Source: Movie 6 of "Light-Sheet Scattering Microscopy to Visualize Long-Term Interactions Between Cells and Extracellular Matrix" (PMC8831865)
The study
The authors use elastically scattered light in a light-sheet microscope (LSSM) to image collagen matrices without a label, combine it with fluorescence, and test its use for following cells in 3D collagen.

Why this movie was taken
It is part of the live imaging of cell-matrix interaction, here with a second cell type after melanoma cells. Non-labelled 1.4E7 human pancreatic beta cells are embedded in rat tail collagen (2 mg/ml) labelled with Atto 488. Left panel, Scattering (grey): scattered laser light, not a specific label; cells and collagen can both contribute. Middle, Fluorescence (green): Atto 488 collagen only; the cells carry no dye. Right, Merge. A single slice of a z-stack (82 slices, 0.418 µm step) is shown, at 37°C, every 20 s for 10 min; the clock reads min:s. White frames mark regions chosen by the authors, with an enlarged inset at top left. The scale bar length is not stated for the movie (20 µm in the related figure).

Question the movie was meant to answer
What can be seen at and around the cells and in the nearby collagen over time, and does it differ between scattering and fluorescence?

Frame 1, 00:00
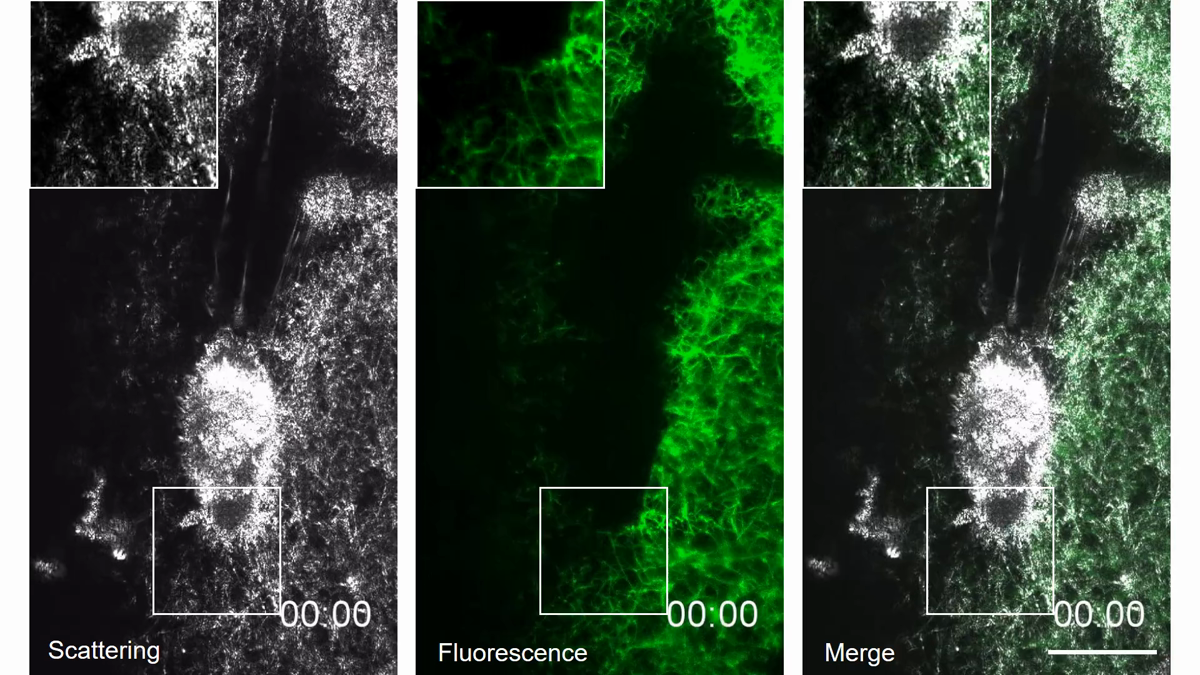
A human beta cell of the 1.4E7 line sits at the edge of a reconstituted collagen I network. In other work, cells in such gels grip fibrils through integrins and pull on them with actomyosin, while the fibrils' stiffness and anchorage resist. This movie asks whether ten minutes is long enough to see the cell's surface move and the nearby collagen yield, and which channel reveals it.

The cell is elongated and scatters strongly, probably from its dense granules, organelles and membranes, whereas Atto 488 leaves its body as a void, so little labelled collagen lies inside it. Its lower end holds a rounder, weaker-scattering region with a ragged, spiky rim, which could be the nucleus or a granule-poor lobe. Labelled fibrils lie against one flank and below this end; some below run roughly away from the cell, which would fit tension, though one frame cannot show pulling.

From the opposite pole, thin straight strands cross a collagen-poor gap, some toward a scattering mass at the gel edge. They lack clear Atto 488 signal, so they are probably cell processes, either filopodia-like or retraction fibres. The collagen on the far side is sparse, or less well illuminated beyond the cell.

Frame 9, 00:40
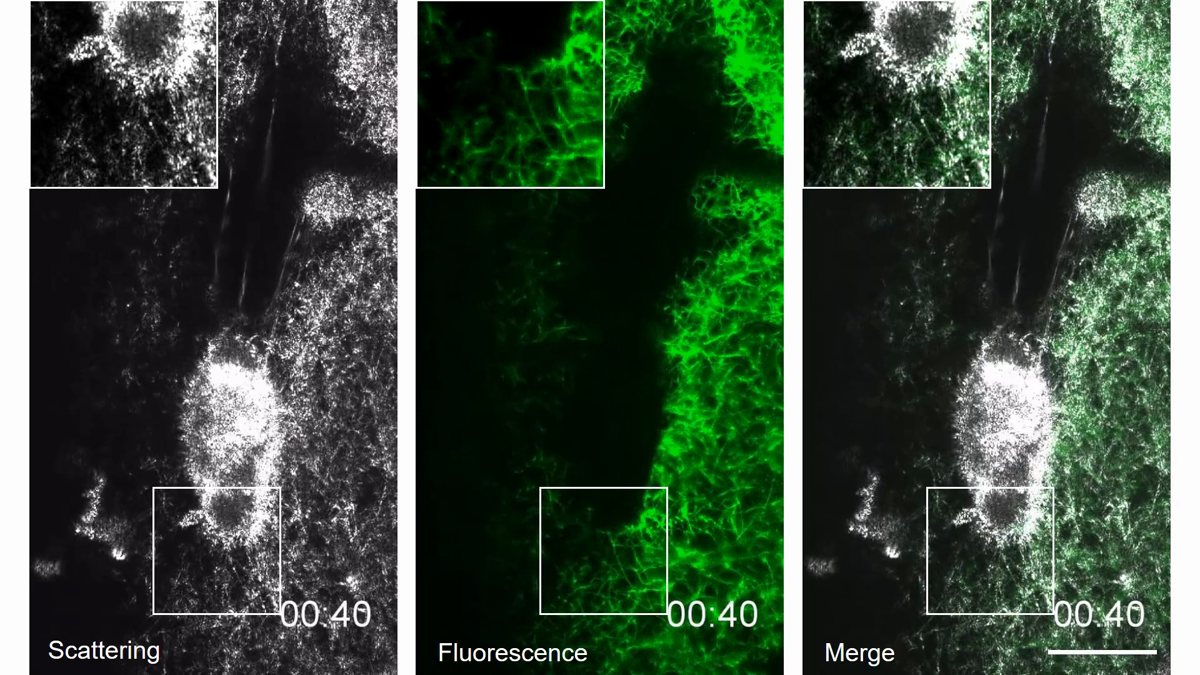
The cell holds its shape and its grip over these 40 seconds, with no net displacement of the neighbouring collagen that I can attribute to pulling. The same Atto 488 fibrils lie below the lower lobe and along the flank. Some look sharper or newly resolved, but so do fibrils far from the cell, which suggests a small shift in the imaged plane rather than local remodelling. That shift could also explain why the bases of the thin strands at the opposite pole fade while a segment near their far end becomes clearer, so I would not call this retraction.

Inside the body, the scattering grain changes from clumped to more even while the outline stays put. Organelles and granules are probably jostling, though the plane shift contributes. The weakly scattering lower region keeps its rounded form and strongly scattering rim, including the small side protrusion, so it is a lasting compartment or lobe, still compatible with a nucleus.

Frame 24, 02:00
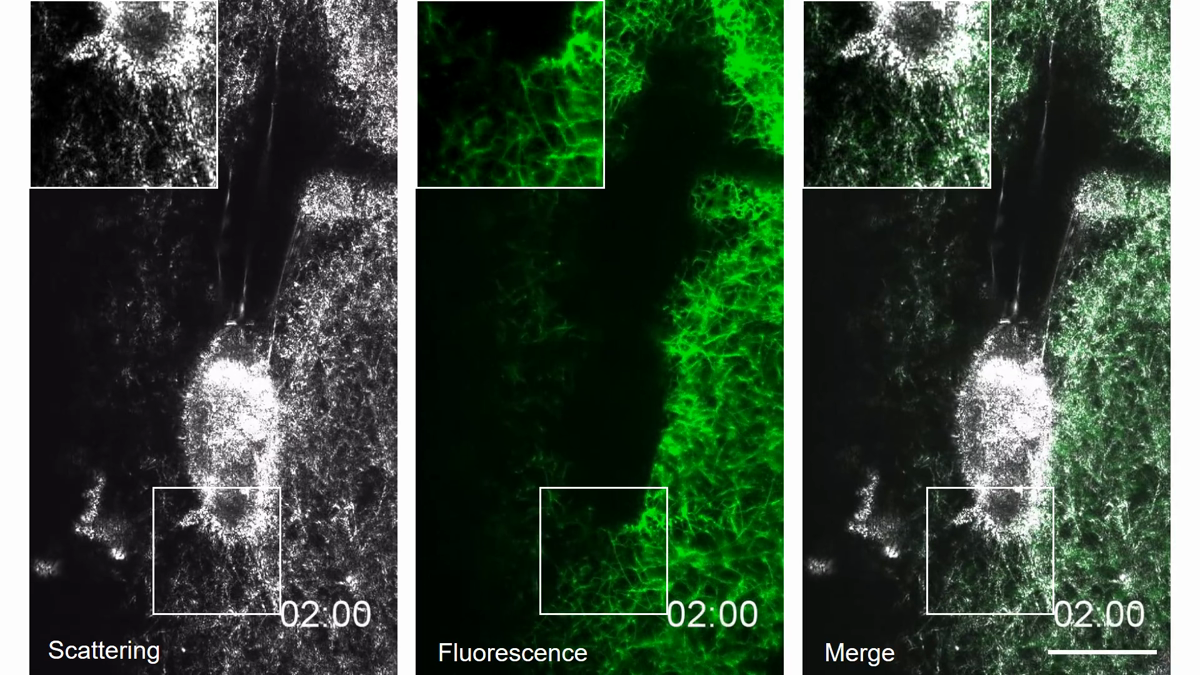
The beta cell has begun to creep toward its upper pole, where its thin strands now look continuous with the cell. Its grainy interior and the lower compartment's edge have shifted that way by a few tenths of a micrometre (taking the bar as the related figure's 20 µm), while a small side protrusion at the lower end stays put. Between about 01:20 and 02:00 the ragged pole also resolves into a smooth dome enclosing a weakly scattering, probably organelle-poor cap. The central strands reach this dome at a short, bright ridge, perhaps a membrane fold or attachment base, while another strand runs along the shoulder. This supports cell processes under some tension, since they stay straight, and argues against the earlier fading being retraction. The scattering mass that strand reaches contains Atto 488 fibrils, so it is at least partly collagen and a plausible anchor.

That mass also turns from round to blocky in scattering. A local change of plane could contribute, but distant collagen keeps its pattern, so the whole sample has not shifted much. In Atto 488, the mass edges toward the cell by about 0.2 µm, a first and marginal hint of pull at the strand's far end; the fibrils beside the lower lobe move less.

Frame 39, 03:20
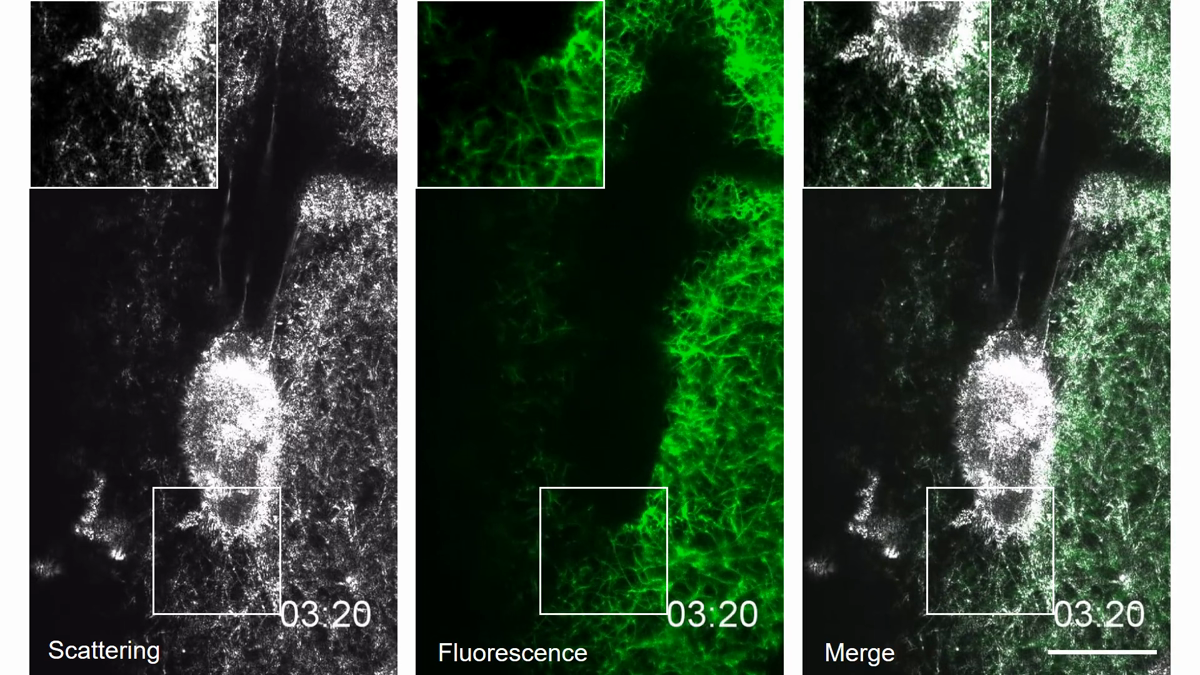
The beta cell keeps creeping toward its strand-bearing pole and remodels the surface there. Its body is now roughly 1 µm from where it began (with the bar taken as 20 µm), while the side protrusion at its lower end stays in place, so the rear is drawing in behind a fixed attachment. The short ridge on the dome at 02:00 tilts into oblique, rod-like segments by 02:20 and is gone by 02:40. The pole then grows more ragged, and by 03:20 it tapers into the base of one central strand. A membrane fold or ruffle, probably actin-driven, could collapse this fast, and a cone-shaped base is what a membrane process under tension would produce. The cap also fills with scattering grains, perhaps organelles carried forward with the body.

The neighbouring central strand ends short of the pole, at least in this plane. The weakly scattering lower compartment is distinct again, with short spikes still around its rim.

The Atto 488 network keeps its pattern but not quite its place: fibrils at the corner between flank and lower lobe have shifted by about 0.2 µm in the direction the cell is moving, while distant fibrils have not. The cell is probably dragging them.

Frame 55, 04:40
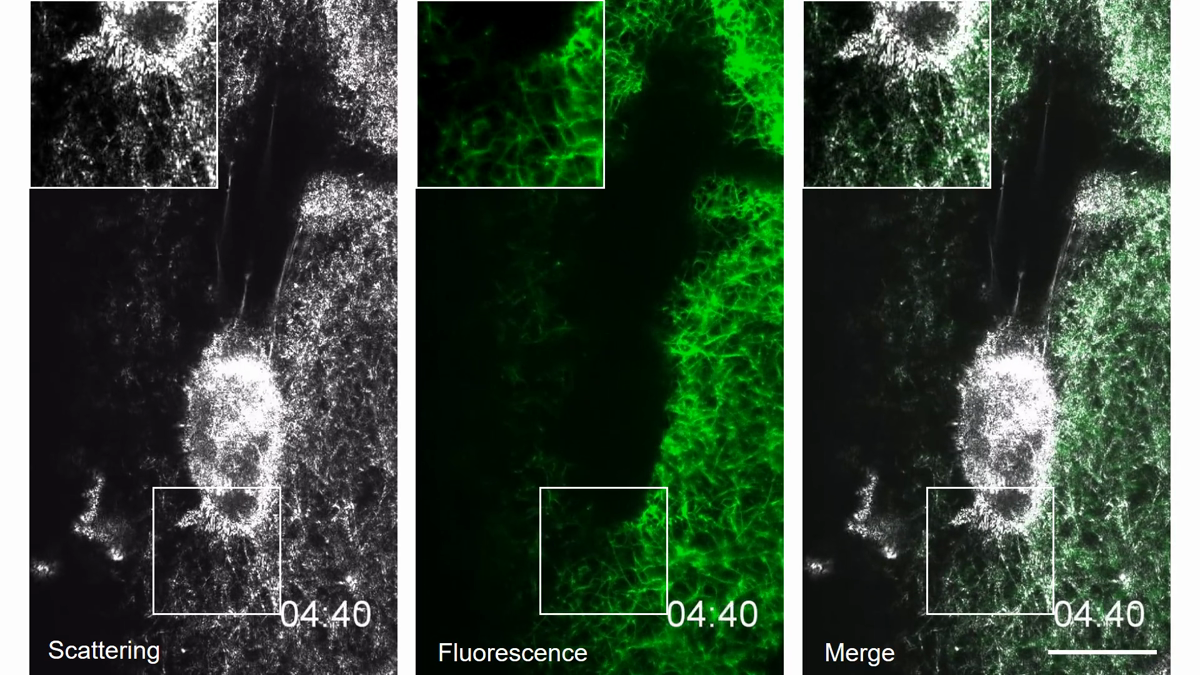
The beta cell advances toward its tethers, which turn out to be more numerous than they looked. By 03:40 the strand along the shoulder resolves into several parallel lines ending near the Atto 488-containing mass. As the cell moves toward this end, they are probably adherent processes or stretched membrane folds that share the load, rather than fibres left behind by a retreating edge. At 04:00 the neighbouring central strand meets the base of the other in a V at the upper pole, then seems to stop short again. It most likely leaves the imaged plane, so my earlier statement that it ends short was true only of that plane.

A bright bead on that strand lies farther from the cell in each frame from 04:00 to 04:40, covering nearly 4 µm in the first 20 s if it is one object. Membrane or cargo could move outward along the strand, although a loose particle or different stretches entering focus could mimic this. The pole loses its cone and becomes broad and granular.

At the other end, the lower compartment's edge draws in while the tips of its spikes stay near the collagen. The Atto 488 fibrils at the corner of the flank have now been carried about 0.4 µm along with the cell, while those below the lobe start to slip the other way, as if released.

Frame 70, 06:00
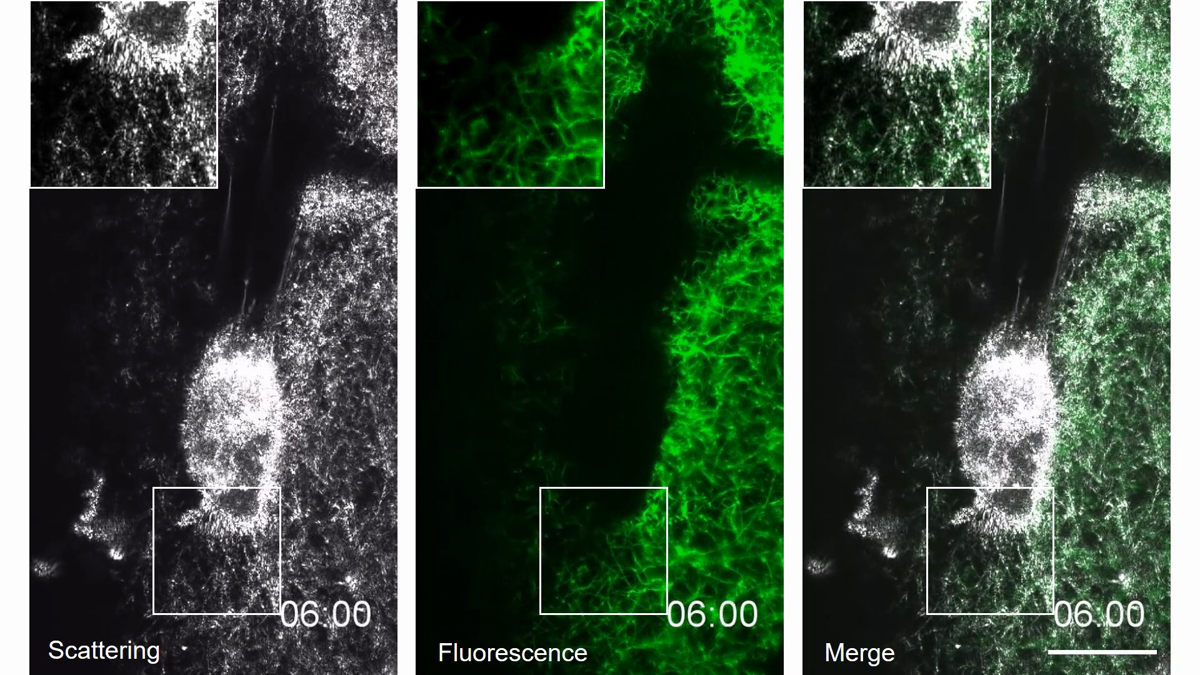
The beta cell's lower end pulls away from the collagen as its body creeps on toward the tethers. The compact rim below the lower lobe opens between 05:00 and 06:00 into a broad fringe of radial spikes. Their tips hardly move while the lobe's edge recedes, so the fringe widens because the cell withdraws, not because spikes grow out. They are probably retraction fibres; in other work, such fibres are left behind a withdrawing cell edge that is still attached (PMC11081009). The weakly scattering compartment travels with the body, which explains much of its apparent flattening.

The Atto 488 mesh beneath the lobe shifts sideways and slightly away from the cell between about 04:20 and 05:20, then settles. Fibrils relax in this way when bladder cancer cells detach their rear (PMC9098560), so release of earlier tension is a fair guess, although part of the sideways shift also occurs on the cell's far side. The flank fibrils stay displaced toward the upper pole.

At that pole, a short, bright rod appears at 05:20 between the central strand and the shoulder bundle, lies shorter against the strand's base by 05:40 and is faint by 06:00. This fits a small filopodium folding back, or one swinging through the plane. The bead on the neighbouring strand is faint at 05:00 and gone by 05:20, so its outward movement cannot be followed further.

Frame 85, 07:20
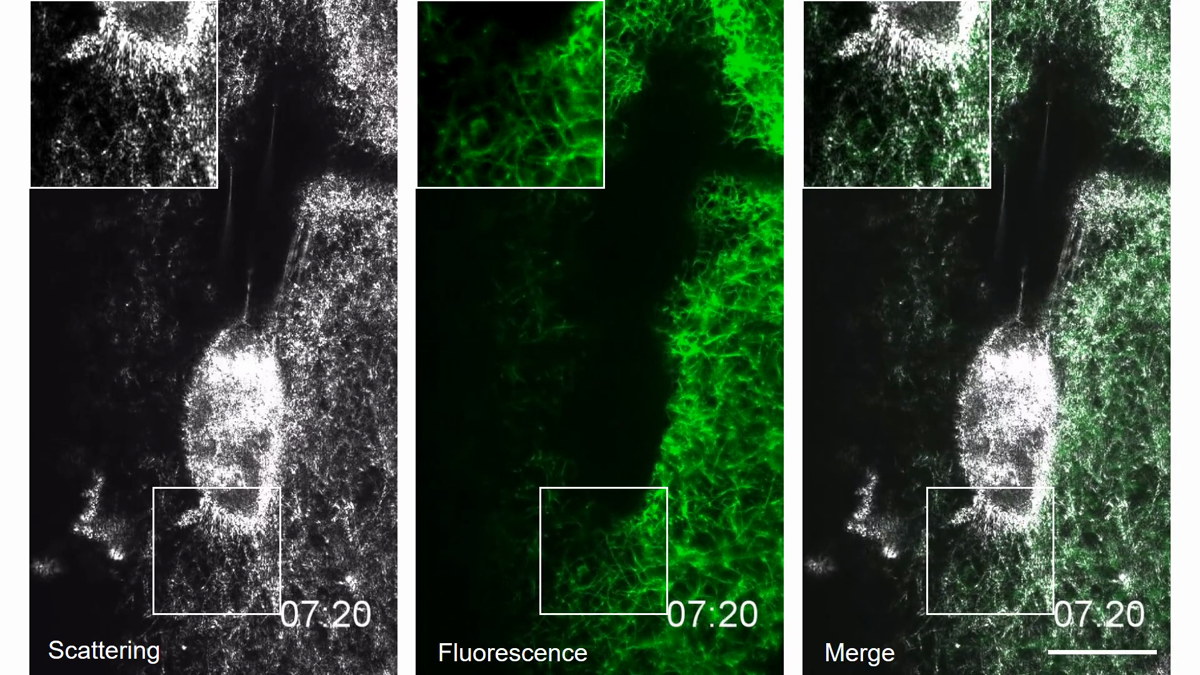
The beta cell keeps moving slowly toward its gap-spanning tethers while the membrane at their root changes within single 20 s steps. From 06:20 the granular upper pole clears again into a weakly scattering cap, with the central strand rooted at its apex. At 07:00 the lower part of that strand widens into a bright, forked wedge, and by 07:20 it is a single thin line on a smooth dome. A small membrane web or side process, opening and then folding onto the strand, would explain this, although a second strand briefly crossing the imaged plane would look similar. The shoulder bundle again shows several separate, straight lines, which supports a group of tethers under tension.

The spiky fringe persists below the lower lobe while the weakly scattering compartment rides away from it with the cell body, as expected of retraction fibres still anchored at their tips.

In Atto 488, the fibrils at the lower flank hold the displacement they had gained by 06:00, and the collagen mass at the end of the shoulder bundle begins to shift again toward the cell. The gel is therefore probably being drawn in from the tether side too, by a few tenths of a micrometre in all.

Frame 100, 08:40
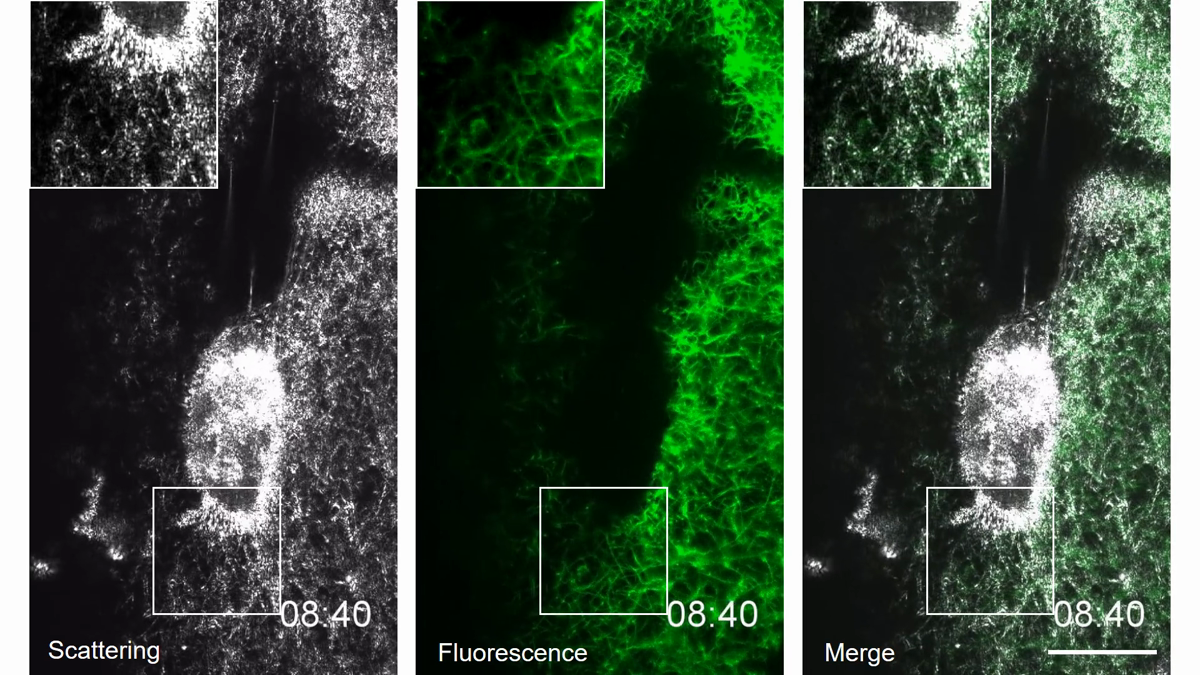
The beta cell's upper pole keeps reshaping as the body edges toward its tethers, and the active membrane now lies toward the shoulder bundle. At 07:40 the base of the central strand opens into a narrow inverted V, which closes to a short bright root by 08:00. Since a similar fork appeared at 07:00, the root probably holds a small membrane web that repeatedly opens and folds, or two strands that separate slightly. By 08:20 the smooth dome turns granular, and by 08:40 short oblique rods line a slope from the strand's base to the shoulder bundle. This could be a ruffle or membrane sheet advancing between the two attachments, on the side toward which the body is moving. However, the nearby collagen mass has become rounder and the bundle's lines less distinct, so a local change of plane may contribute.

At the lower end, the fringe persists between the receding body and the collagen. The fibrils there stay where the earlier shift left them, whereas the Atto 488-labelled mass at the far end of the bundle continues to creep toward the cell, reaching about half a micrometre. A sustained pull through the tethers would explain this best.

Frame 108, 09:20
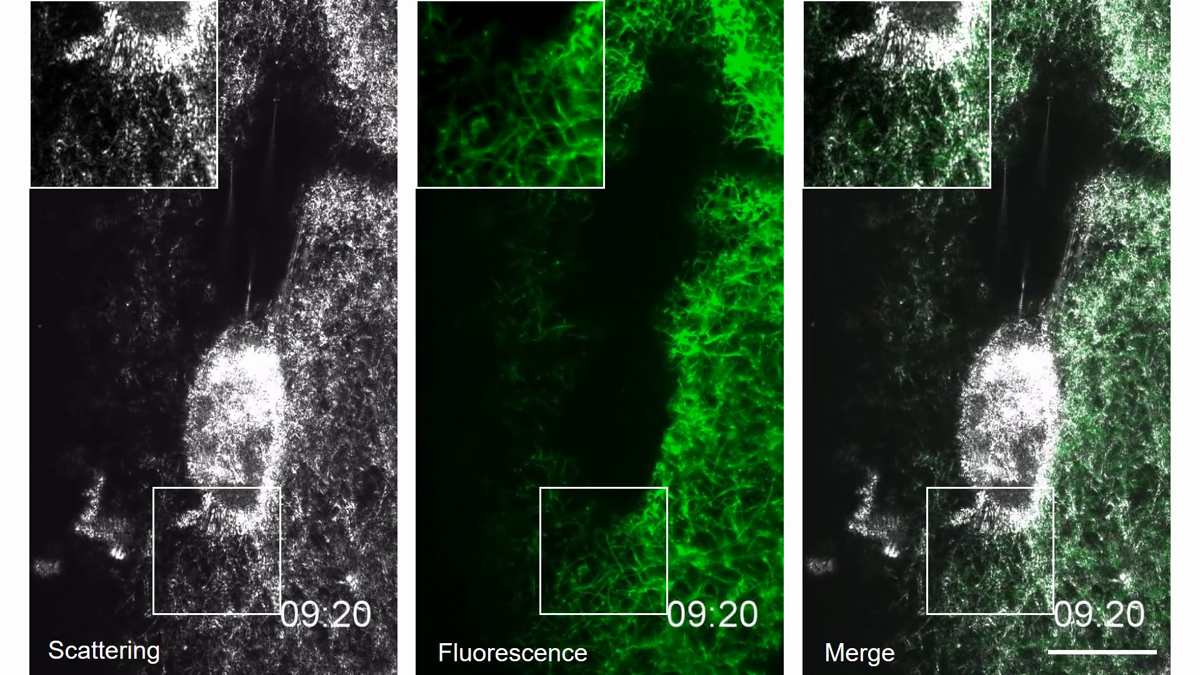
The beta cell loses most of the sheet-like slope at its upper pole within one 20 s step, while its tethers hold. By 09:00 most of the oblique rods between the central strand and the shoulder bundle are gone, leaving a notch beside a narrower, rounded dome. One short rod remains next to the bundle, and this shape persists at 09:20. A ruffle or membrane sheet folding back between two fixed attachments could do this. The shoulder bundle runs down as straight lines toward the cell's flank, as expected if its strands are rooted there and taut.

The collagen mass turns from round to blocky in scattering, so a local change of plane remains a rival explanation for the slope. In Atto 488, the mass keeps its fibril pattern but stands a little closer to the cell than before, consistent with a slow pull along the bundle.

The lower compartment has not simply flattened: it has moved with the body toward the upper pole. A bright, curled feature above it gives way to weakly scattering patches, perhaps shifting organelles. The spiky fringe still bridges the widened space to the collagen, and the fibrils below it show no further clear movement.

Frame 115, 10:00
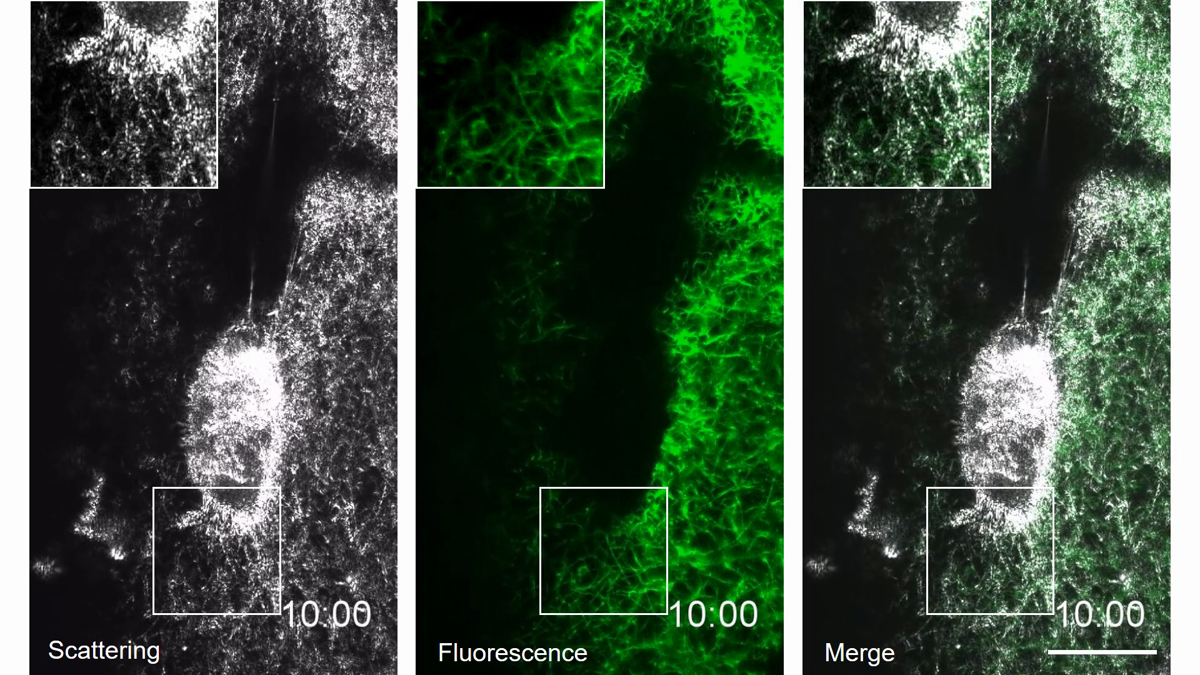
The beta cell ends the ten minutes still tethered, but not where it began: its body lies roughly 3 µm nearer the strand-bearing pole and the collagen flank (bar taken as 20 µm), about 7% of its length. Its rear has drawn in behind an anchored spiky fringe, while the side protrusion and distant collagen stayed put. This is slow crawling or contraction toward the tethers, with little further advance after 09:20.

The membrane stays active between the central strand and the shoulder bundle. A short, bright rod lies at the bundle's root by 09:40 and is sharper at 10:00. It resembles the one at 05:20 and is probably a small protrusion or fold, although a structure entering the imaged plane would look the same. A fainter strand on the collagen-poor side vanishes by 09:40 without a visible recoil, so leaving the plane is likelier than snapping. Fine spikes stand out along the free flank, and the bright curl in the lower body returns.

The Atto 488 network shows a matching, smaller deformation. Fibrils at the lower flank have moved about half a micrometre with the cell and the tethered mass slightly more toward it, while distant fibrils barely moved. The cell is probably drawing collagen in from both ends.

